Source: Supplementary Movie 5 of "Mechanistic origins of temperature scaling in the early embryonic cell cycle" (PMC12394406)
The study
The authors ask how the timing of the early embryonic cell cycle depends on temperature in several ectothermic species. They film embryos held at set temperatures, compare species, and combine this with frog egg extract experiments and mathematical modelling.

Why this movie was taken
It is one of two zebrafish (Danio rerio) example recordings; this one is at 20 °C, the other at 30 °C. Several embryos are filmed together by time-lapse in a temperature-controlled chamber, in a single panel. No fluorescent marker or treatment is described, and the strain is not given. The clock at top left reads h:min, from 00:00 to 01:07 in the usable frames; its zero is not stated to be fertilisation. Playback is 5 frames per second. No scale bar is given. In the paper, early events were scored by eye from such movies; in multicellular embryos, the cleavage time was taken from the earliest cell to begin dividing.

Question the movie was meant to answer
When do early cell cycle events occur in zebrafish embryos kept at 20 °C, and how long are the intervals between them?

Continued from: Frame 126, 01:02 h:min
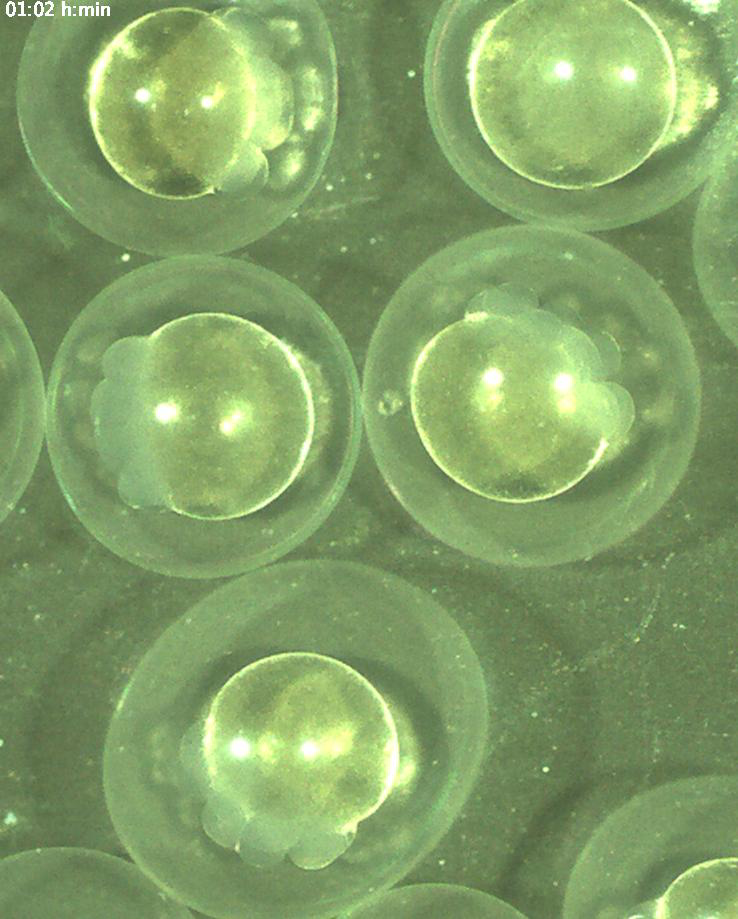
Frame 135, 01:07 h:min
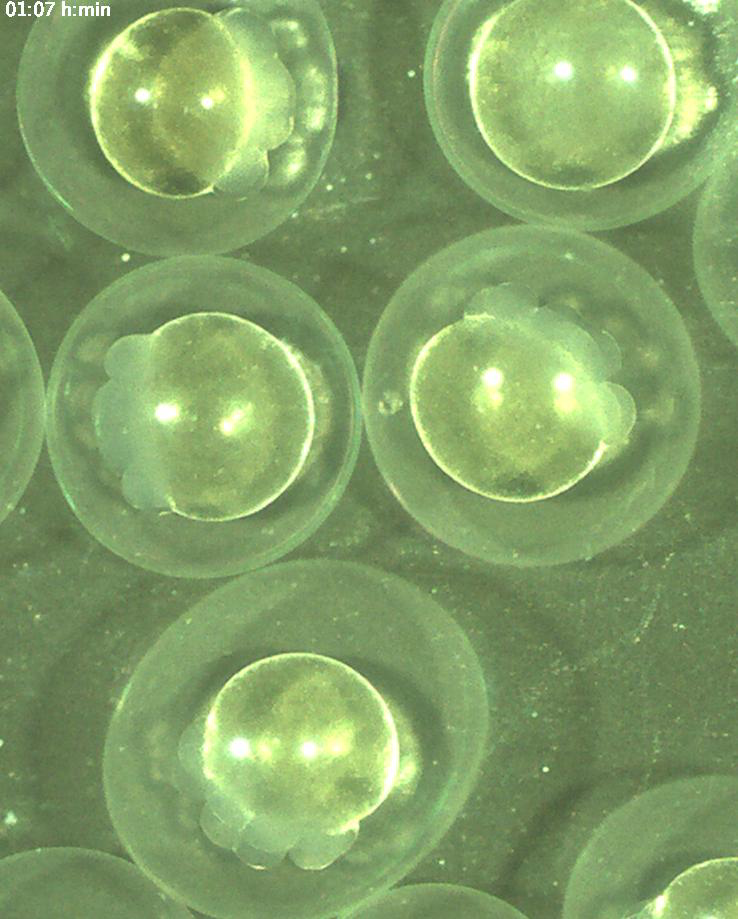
The embryos remain between cleavages at about the eight-cell stage, with the blastomeres still rounded and the yolk reshaping beneath them. No new furrow appears in any readable cap. In the middle-right embryo, the yolk shoulder at the cap margin gradually flattens into a sharper corner, and the upper-left yolk–cap border stays crisp and fairly straight. The middle-left embryo's outer blastomeres stay distinct from its broad centre.

Yolk flattening was also noted at about 00:16 and 00:42, so its return near 01:07 recurs roughly every 25 minutes. The change is small and was not followed in the same embryo each time, but it agrees with the furrow-based estimate. Cortical tension and cycling actin probably drive it, perhaps following Cdk1 activity, which is not visible here.

The lower embryo's third furrow is now about 16 minutes old without a successor, again longer than a standard 28.5 °C cycle. At this pace, its next furrow would come near 01:16, beyond the usable frames.

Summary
Each zebrafish embryo divides only its cap of clear cytoplasm, leaving the yolk uncleaved. In zebrafish generally, a maternally supplied Cdk1–cyclin B oscillator times mitosis, and actomyosin furrows follow. Neither is visible here, so furrows serve as the readout.

Four embryos are readable. At 00:00 the first furrow is probably already under way. The two blastomeres round up and separate by about 00:10–00:16, then flatten together by 00:27, each embryo on slightly different timing. Overlapping contours probably mark the two-to-four-cell cleavage, largely hidden along the line of sight: from about 00:20 in the upper-left embryo and 00:22–00:26 in the middle-right and lower ones, clear in all three by 00:36. After the cells relax again, third-cycle furrows appear at about 00:45 in the upper-left embryo, 00:47–00:48 in the middle-right and 00:51–00:52 in the lower, where a row of four lobes fits eight cells. The middle-left embryo follows, with clear lobes by about 00:56–00:58. At 01:07 no further furrow has appeared. Rounding, relaxation and yolk reshaping broadly accompany each cycle, probably through changing cortical tension and actin-driven movement of cytoplasm.

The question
The movie answers this partly. The first furrow precedes 00:00, so neither its onset nor the time from fertilisation can be measured. The second is judged from hidden, overlapping contours and is uncertain by a few minutes; the third is clear. The second-to-third interval is about 24–25 minutes in the upper-left embryo, 22–25 in the middle-right and perhaps 27–28 in the lower. In the lower embryo, two cycles average at least about 25 minutes. The upper-left yolk–cap border gives an independent check, being sharpest at about 00:11–00:12 and 00:36–00:37, 25 minutes apart. All exceed the 15 minutes known at 28.5 °C. This movie contains no warmer comparison, but in the companion 30 °C recording the same kind of border sharpening recurs about every 9–15 minutes, roughly half as long. The next cleavage at 20 °C is not seen.

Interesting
1. The upper-left yolk–cap border is sharpest near 00:11–00:12 and 00:36–00:37 and sharpens again from about 00:56 to the end; it is blurred near 00:26 and 00:48. The lower embryo's border is crisp near 00:16 and 00:45–00:48, then blurs shortly before its third furrows. This could be cycling actin-driven separation of cytoplasm from yolk granules. I am fairly sure of the recurrence, less of the cause; rolling or focus could contribute. Image F-actin and a Cdk1 sensor together, then inhibit actin.

2. Blastomeres stay rounded with open clefts for much of the cycle. Cytokinesis and membrane adhesion may slow with cold differently from the oscillator, perhaps letting furrows overlap the next mitosis. This is speculative. Measure furrow ingression and nuclear timing across temperatures with membrane and histone markers.

3. Siblings spread over about ten minutes at the third cleavage, from the upper-left embryo to the middle-left one. The upper-left embryo also seemed to lead at the second, by perhaps two to four minutes over the lower one, against about six at the third. Different fertilisation times or individual periods could explain this; I am moderately sure of the order, since orientation can hide furrows. Follow timed, fixed-orientation embryos through more cycles: a constant lag indicates different starts, a growing one different periods.

